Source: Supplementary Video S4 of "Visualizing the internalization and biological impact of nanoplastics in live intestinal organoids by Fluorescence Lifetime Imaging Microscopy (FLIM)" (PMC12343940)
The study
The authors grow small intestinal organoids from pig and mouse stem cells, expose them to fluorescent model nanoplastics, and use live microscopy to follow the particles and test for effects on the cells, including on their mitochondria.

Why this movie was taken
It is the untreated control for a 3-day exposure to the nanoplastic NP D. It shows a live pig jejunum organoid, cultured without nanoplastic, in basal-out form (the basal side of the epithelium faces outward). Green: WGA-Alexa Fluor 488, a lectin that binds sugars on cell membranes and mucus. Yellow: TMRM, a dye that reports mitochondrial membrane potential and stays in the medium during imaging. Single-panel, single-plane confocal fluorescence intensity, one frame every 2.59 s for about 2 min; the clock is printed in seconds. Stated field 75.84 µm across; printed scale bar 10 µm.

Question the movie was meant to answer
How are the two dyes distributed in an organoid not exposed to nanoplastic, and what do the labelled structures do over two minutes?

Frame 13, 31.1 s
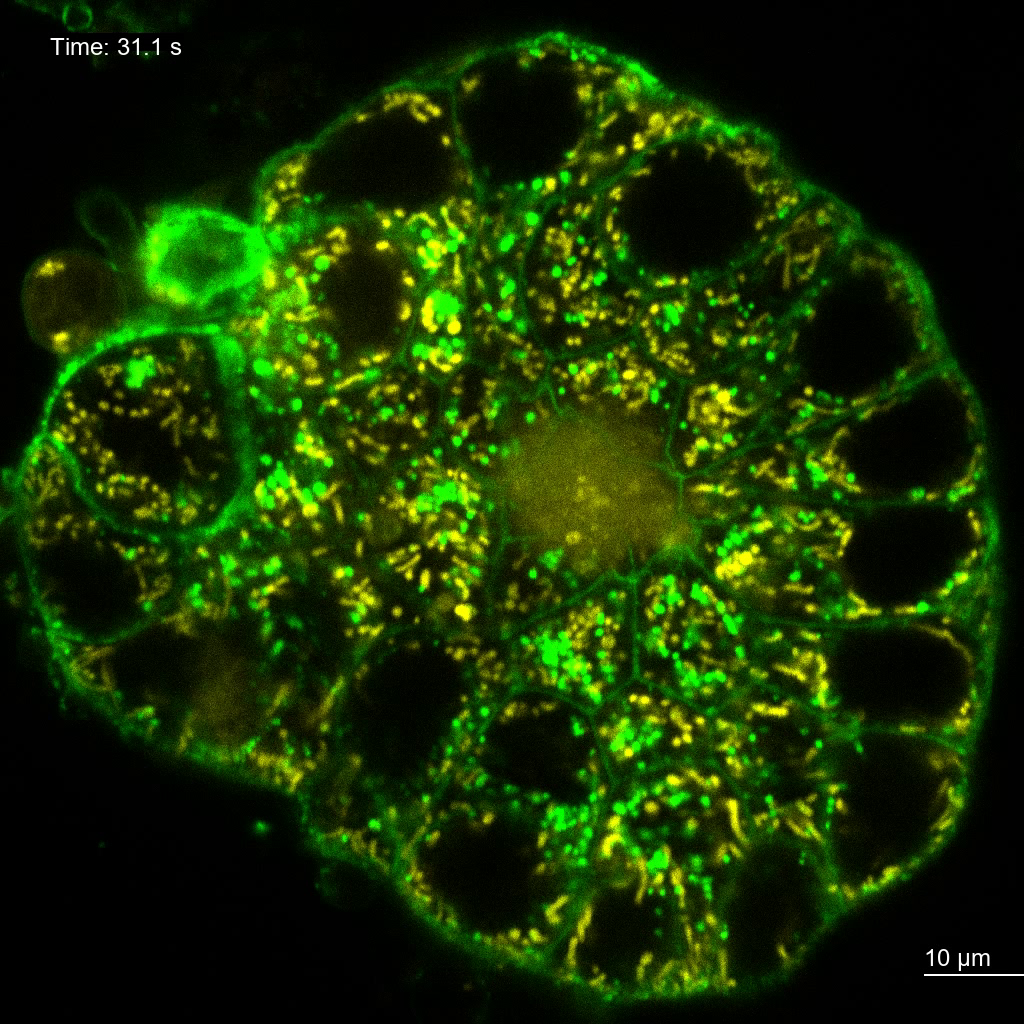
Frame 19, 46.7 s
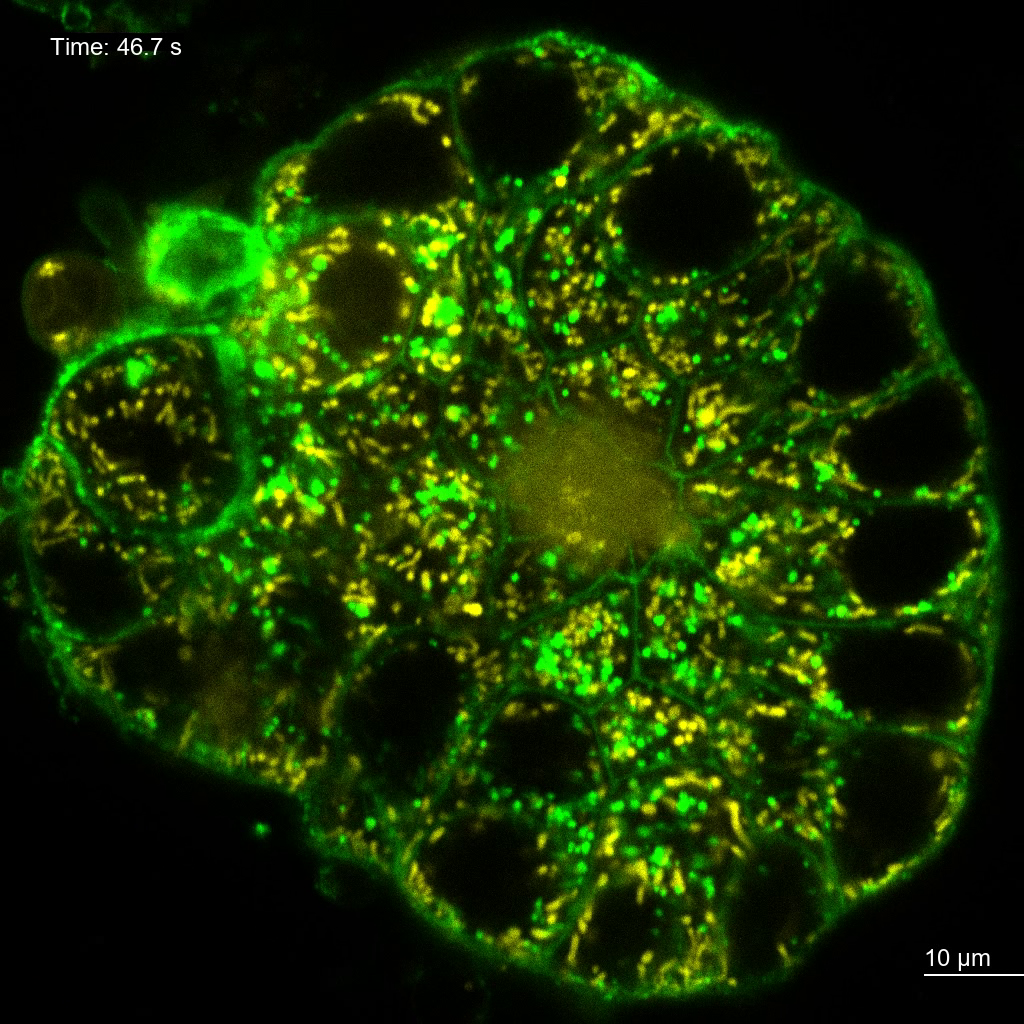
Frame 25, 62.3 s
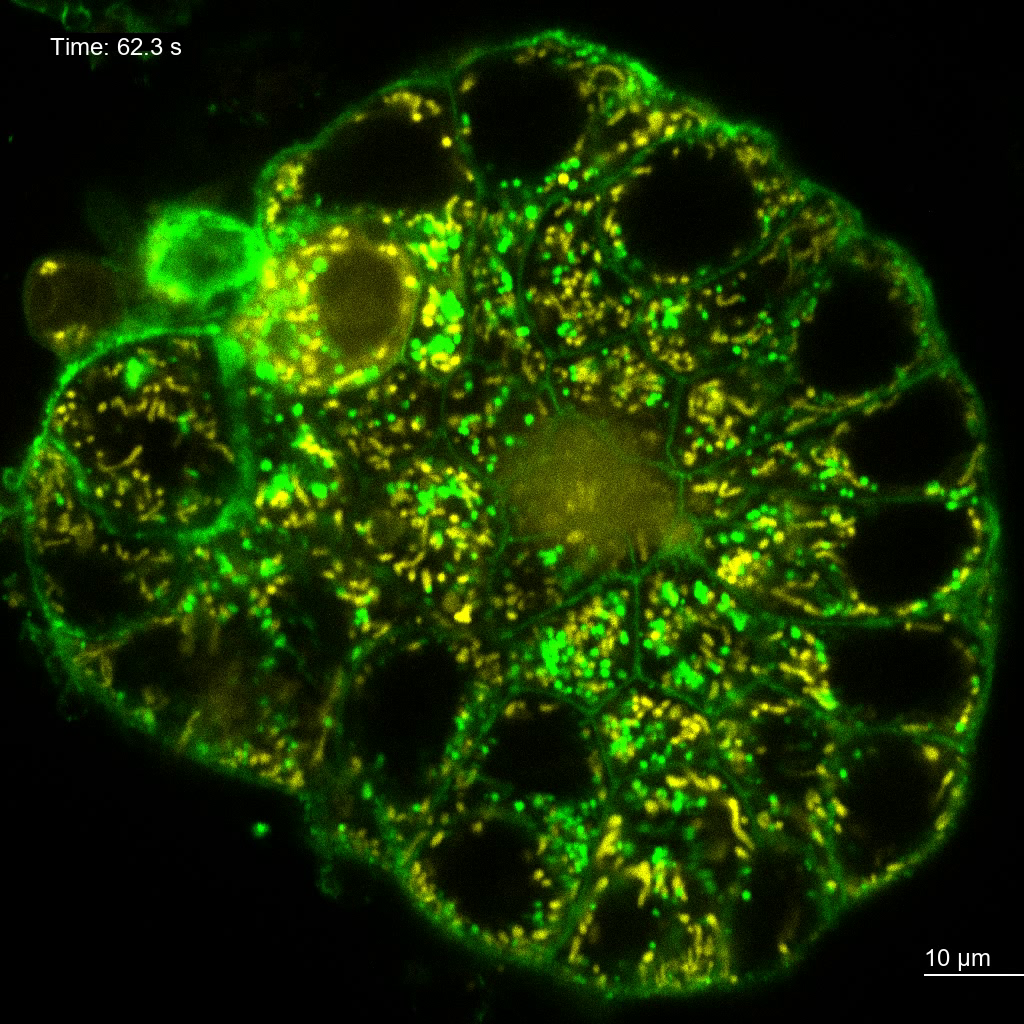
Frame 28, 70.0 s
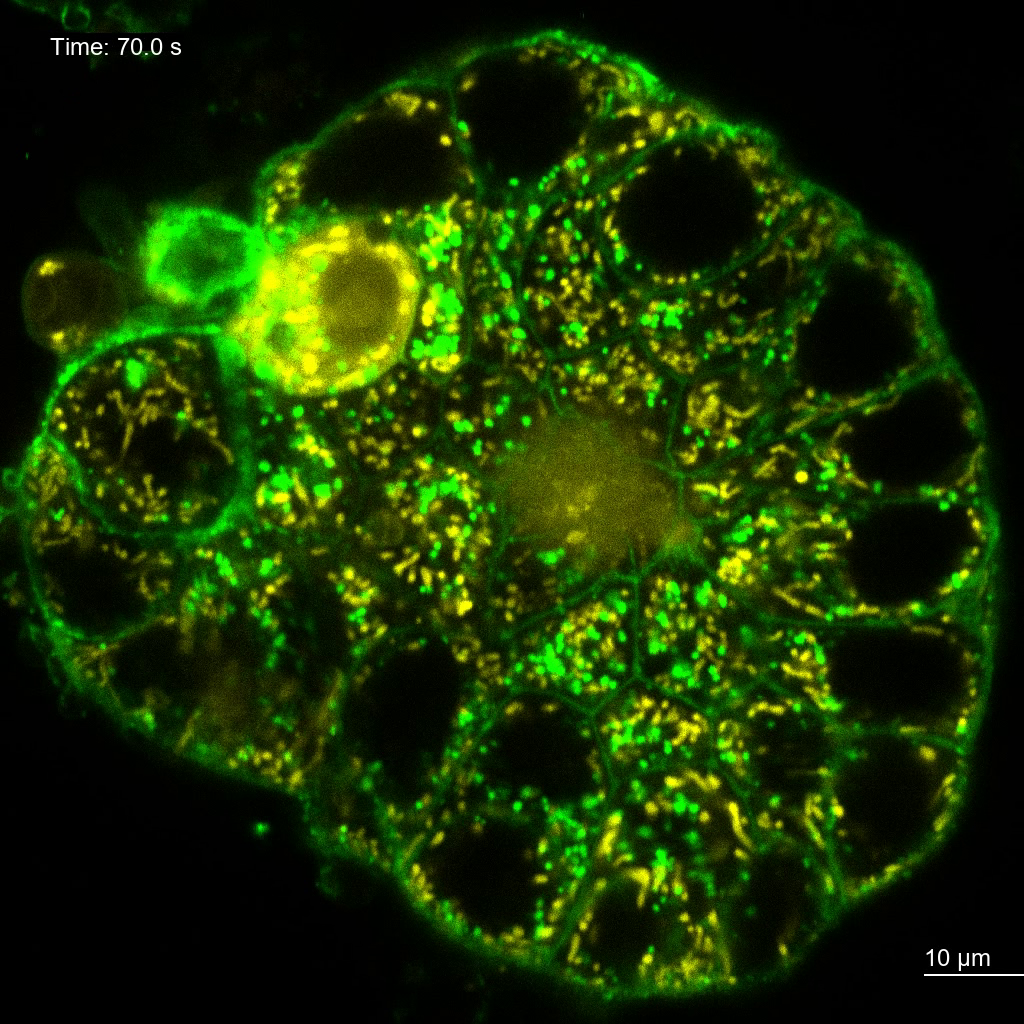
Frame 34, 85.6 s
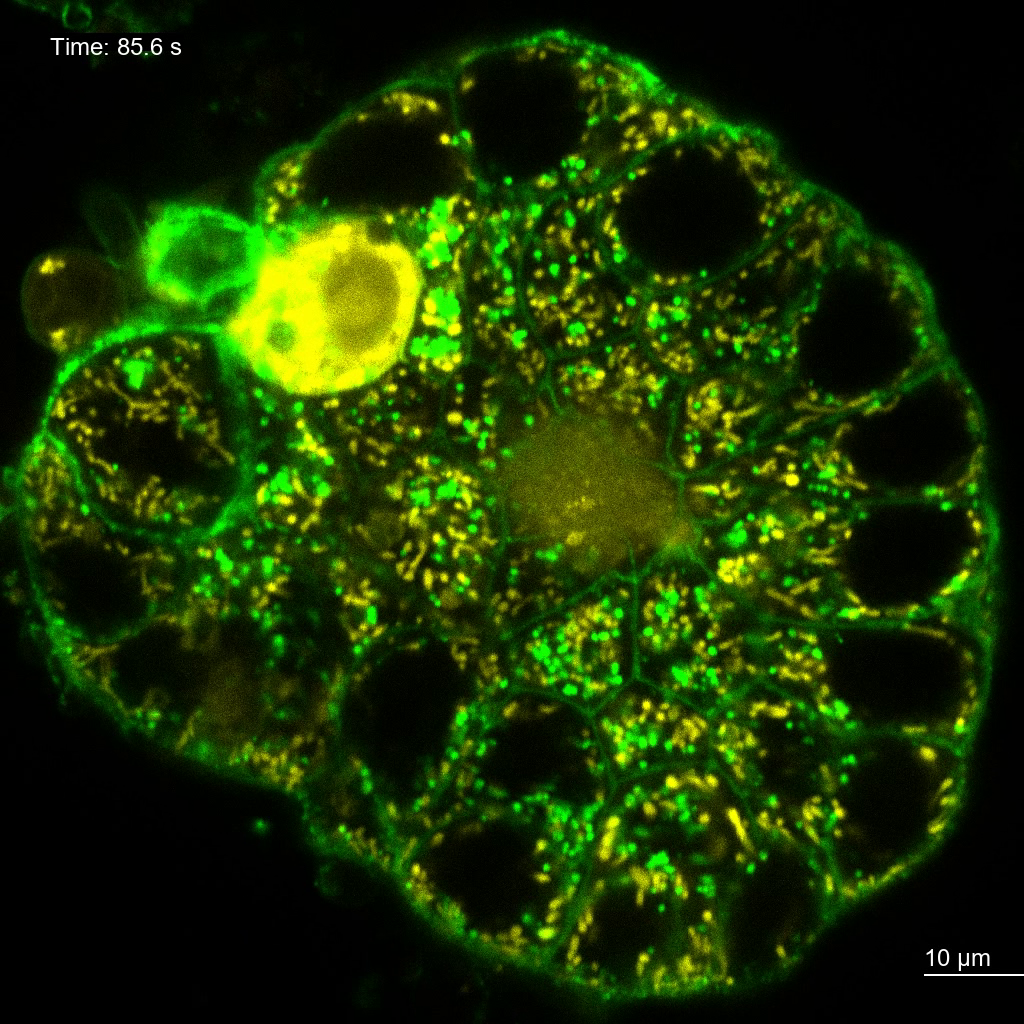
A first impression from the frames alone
One cell in an untreated organoid goes from mitochondrial to diffuse TMRM in under a minute while its total signal rises. Frames: the nucleus and cytosol of this cell brighten from about frames 13-16, most steeply over frames 25-31. The cytoplasm is almost uniform by frame 34 and stays so to frame 47. The border stays sharp, the cell does not swell, and neighbouring nuclei stay dark. Known: depolarized mitochondria release TMRM, and relief of quenching can raise whole-cell signal, but spontaneous rises that an uncoupler does not prevent also occur (PMC3587568). Inference: the sustained gain in total signal, with no mitochondrion seen to dim first, means simple emptying of mitochondria is not a full explanation. Plasma-membrane hyperpolarization, loss of dye export and a permeability transition all remain possible. The event matters because this is the control: a lone cell like this in a treated organoid would not show toxicity.

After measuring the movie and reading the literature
One control gut cell floods with mitochondrial dye
In one organoid never exposed to plastic, a single cell filled its cytoplasm and nucleus with a mitochondrial dye within about a minute while the rest of the organoid stayed level; losing mitochondrial polarization is the likely but untested cause.

The cause of this event cannot be settled here: lifetime, a second potential dye, a death marker and light-dose variation are all missing. What is seen is one cell, in one of three TMRM movies.

That cell, at the margin of an unexposed organoid, starts with TMRM in separate mitochondria around a dark nucleus. Cytosol brightens slowly for about 40 s, then cytosol and nucleus rise together, half-risen at 65-68 s at seven sites, and stay bright from about 85 s to the end. The nucleus goes from about 16 to 165 and the core mean rises at least 3.6-fold. The rest of the organoid is level, the outline hardly changes and drift is 2 pixels or less. The WGA-bright neighbour does not flood (17.8 to 21.0). A gain change or a cell entering the plane is very unlikely.

The first reading overstates the end state. A fifth of cytoplasmic pixels clip, and mitochondrion-like bodies still stand out in the last frame. Mitochondrial contrast does fall before heavy clipping, 182 to 145 grey levels against 197 to 192 elsewhere, but absolute peaks do not dim. Redistribution is shown; emptying is not.

The cell may have been abnormal earlier. Its TMRM structures moved little: 21-s correlation 0.81 against a median of 0.54. In non-overlapping windows 1 of 17 was higher, in an area that includes part of the scale bar, and this cell's higher contrast favours it. Low mobility is probable; that it foretells the event is not shown.

I favour depolarization of one failing cell whose membrane still holds dye (about 60%). A rising total does not contradict this: uncoupler at low TMRM raised cytosolic and overall signal in neurons (PMC3587568). The size of the gain, undimmed peaks and surviving contrast leave room for dye influx or pool exchange. Light injury is a possible trigger, untested.

The event is absent from the two other TMRM movies, so no rate can be given. The paper does not report it; Fig. 6, S14 and S15 plot per-organoid values. The nearest precedent is the abrupt single-neuron TMRM rise of PMC3587568 at 250-fold more dye. What is new is the setting. The use is a caution: one flooded cell in a treated organoid would not by itself show toxicity.

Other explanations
1. Net dye influx (plasma-membrane hyperpolarization or lost export), mitochondria still polarized: about 18%. For: total rises, peaks do not dim, contrast survives. Against: polarized mitochondria should gain in proportion, yet peak/cytosol falls 6.1 to 2.8 by frame 25 (partly the display ceiling).
2. Movement between quenched and unquenched, partly non-mitochondrial pools, as PMC3587568 proposes: about 14%. For: same abrupt single-cell look. Against: that needed micromolar dye and 45-60 min. No lifetime here.
3. Plasma-membrane rupture: about 5%. Against: dye retained, border sharp, nuclear G-R unchanged. Small-ion leak not excluded.
4. Cell moving into plane, focus, bleed-through or gain change: about 3%. Against: same mitochondria and outline in place, nucleus fills gradually, rest level.
Light injury is a possible trigger of the best explanation, not an alternative: supported in other systems (PMC4244163, PMC11567556), untested here; only one cell responds.

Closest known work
Nearest: PMC3587568 (opened). Same: abrupt, single-cell, uncoordinated TMRM rise in mitochondria and cytosol together, after a gradual prelude, saturating detectors. Differs: neurons, 2.5 uM dye (250-fold more), 45-60 min, illumination excluded, FCCP-insensitive, later apoptosis. Left as new: the setting only, one epithelial cell in an intact pig organoid at 10 nM.
PMC4244163 (opened): TMRM illumination gives local reversible pore flickering in myotubes. Differs: no lasting cytosolic redistribution.
PMC11567556 (opened): live-scan phototoxicity in intestinal enteroids. Differs: no single-cell TMRM event in the passages read.
PMC9146742 (not opened; abstract): photon-stress TMRM pore model in cardiomyocytes.

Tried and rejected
First mask filled the frame after a crop-offset error; redone in a check. A check returned no output; redone as a check. Nuclear shrinkage (about 52 to 45 px) depends on edge definition; not claimed. WGA mobility: not distinctive. Wave: t50 spread about 3.5 s, near one frame. Lumen as dye source: 61 to 48 by frame 27, then 52-58, not claimed. Neighbour brightening: misplaced ROIs. S3 brightening: not the same event. Complete emptying of mitochondria: not testable under clipping.

